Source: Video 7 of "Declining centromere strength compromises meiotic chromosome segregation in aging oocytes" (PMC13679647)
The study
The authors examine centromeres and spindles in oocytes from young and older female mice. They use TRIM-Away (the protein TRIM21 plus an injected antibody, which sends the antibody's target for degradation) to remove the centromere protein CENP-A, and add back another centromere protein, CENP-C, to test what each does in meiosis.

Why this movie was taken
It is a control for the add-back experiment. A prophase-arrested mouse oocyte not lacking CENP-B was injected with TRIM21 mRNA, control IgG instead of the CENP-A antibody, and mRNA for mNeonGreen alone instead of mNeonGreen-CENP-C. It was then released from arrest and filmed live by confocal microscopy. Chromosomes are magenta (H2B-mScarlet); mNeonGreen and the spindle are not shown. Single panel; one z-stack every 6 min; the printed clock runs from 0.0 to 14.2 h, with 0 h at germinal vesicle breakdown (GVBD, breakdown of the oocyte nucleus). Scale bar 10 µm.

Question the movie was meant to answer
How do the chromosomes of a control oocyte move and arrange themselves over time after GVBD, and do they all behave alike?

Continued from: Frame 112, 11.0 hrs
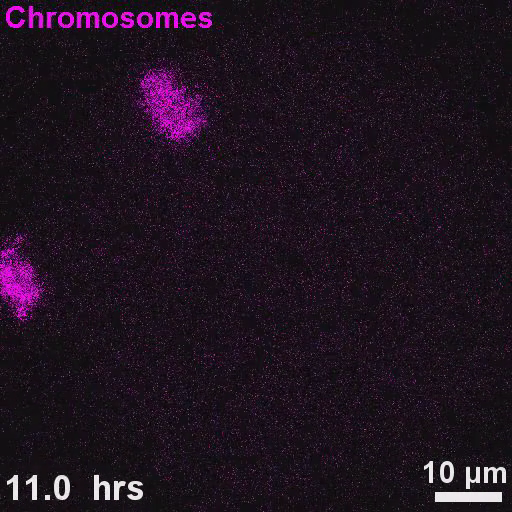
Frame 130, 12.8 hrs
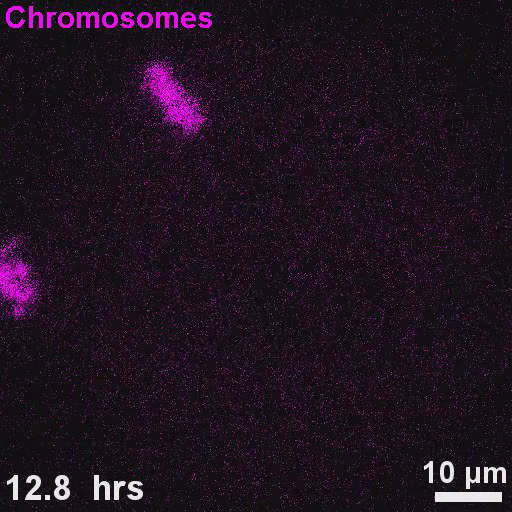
The oocyte's retained set now looks like a stable metaphase II plate, with dyads held at the equator of a spindle that is not shown. The widening at 11.0 h reverses by 11.3 h. The bar loosens slightly at 11.6 to 11.9 h with a notched outline, then slims to about 4.5 to 5 µm by 12.5 to 12.8 h, its straightest and smoothest form so far. Its length stays near 12 to 13 µm and its tilt barely changes, so this is probably dyads settling at the equator, with slight rocking of the plate adding to the changes in width.

No sister chromatids separate and no chromosome strays, as expected if Emi2 keeps APC/C restrained while the egg awaits fertilisation. Having held the bar form for over three hours, the set has more than paused briefly before anaphase.

The edge set stays lobed, with its prong and small gaps, and never aligns, which again fits a polar body. Spacing holds near 35 µm, so its earlier rise has levelled off.

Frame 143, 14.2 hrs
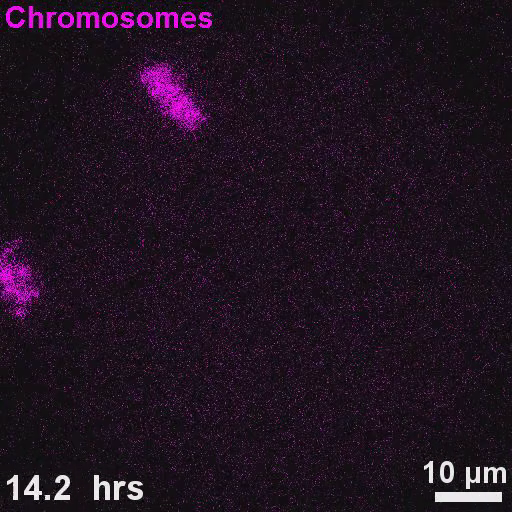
The oocyte's retained dyads remain at the metaphase II plate, with no sister separation by 14.2 h, as expected if Emi2 still restrains APC/C. The bar stays about 12 to 13 µm long and 5 to 6 µm wide. It bends at 13.2 h and straightens by 13.5 h, and its tilt varies only slightly, so dyads or the whole plate probably rock without losing alignment.

The other set stays lobed and pronged about 35 µm away. A faint haze, probably unbound H2B-mScarlet in the cytoplasm, seems to place the bar just inside the oocyte's edge and this set outside it, supporting the polar body reading. The bar points roughly inward, so its spindle would lie parallel to the cortex, as is usual in mouse eggs.

Chromosomes differed in timing, including one temporarily isolated body and a slow anaphase lobe, but visible stragglers rejoined. Control IgG and mNeonGreen therefore did not prevent congression, homolog separation or realignment in this oocyte, although exact chromosome numbers were not resolved.

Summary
A meiotic oocyte divides twice without replicating DNA in between. Microtubules bound at kinetochores first align and separate homologs, then hold sister pairs at metaphase II. Here H2B-mScarlet shows the gathered chromatin at GVBD (0.0 h) breaking into separate bodies by 0.6 h. These briefly form a ring at 0.8 to 1.0 h, spread over about 35 µm by 1.8 h, then regather. A dense band forms by 4.4 h, and from 4.9 h bivalents lie roughly parallel, as expected when homologs are pulled toward opposite poles. A faint cytoplasmic haze outlines the oocyte and shows the plate moving through it, from about 8 to 21 µm off centre between 4.4 and 6.2 h, probably spindle migration. Homologs separate between 6.2 and 6.3 h and reach about 28 µm apart by 6.6 h, fastest at first. One set crosses the oocyte's edge from 6.4 h into the polar body. The retained set loosens by 7.4 h, opens into a ring at 7.7 h and regathers without visibly rebuilding a nucleus. From about 9.5 h it keeps a bar form until 14.2 h just inside the edge, probably metaphase II arrest. The polar body set never aligns. The spindle is inferred throughout.

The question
The chromosomes disperse, regather, align, separate as homologs and realign once, but not in step. One body is left about 11 µm from the group at 0.6 h, others flank the band until about 4.9 h, and two small bodies trail one set at 6.3 h. All visible stragglers rejoin. After anaphase the two sets also differ: the retained one becomes a bar, the polar body one stays lobed. The movie answers the overall sequence clearly (0.0, 0.6, 1.8, 5.8, 6.3, 9.5 and 14.2 h). It answers "alike" only partly, because individual chromosomes cannot be counted or tracked, the spindle is unseen, and this is one oocyte.

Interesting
1. Anaphase starts from an uneven plate. At 5.8 h a body juts poleward, and at 6.2 h an end pair is still angled. The checkpoint may tolerate imperfect alignment, as reported for rare misaligned bivalents in mouse oocytes (PMC3898714). The irregularity is clear; its meaning is moderately sure. Kinetochore and Mad2 imaging, with chromosome counts in the egg, would test it.

2. The polar body set opens a hollow by 8.3 h, later than the retained set's ring at 7.7 h, then regathers without forming a bar. Polar body microtubules may persist, as they do in the labelled control of Video 3, but fail to build a bipolar spindle. I am fairly sure of the shapes, less of the cause. Tubulin and membrane imaging, or brief nocodazole after extrusion, would test it.

3. The plate speeds up to about 0.6 µm/min in the last 12 min before homologs part, while the oocyte's outline stays still. Other mouse oocytes show a spindle acceleration shortly after anaphase onset (PMC7341875), so here falling Cdk1 activity may act before separation is visible. The movement is clear, the cause a guess. Imaging cyclin B1 or securin with the spindle, with and without actin inhibition, would test it.

4. The sets come within about 19 µm at 7.9 h, then lie about 35 µm apart by 11.0 h. They move in opposite directions along the oocyte's edge, the polar body set mainly until about 8.9 h and the retained set mainly from 8.7 to 10.0 h, so turning of the whole oocyte in the image plane is not the cause. Rotation in depth remains possible. Three-dimensional tracking with a cortical marker would settle it.

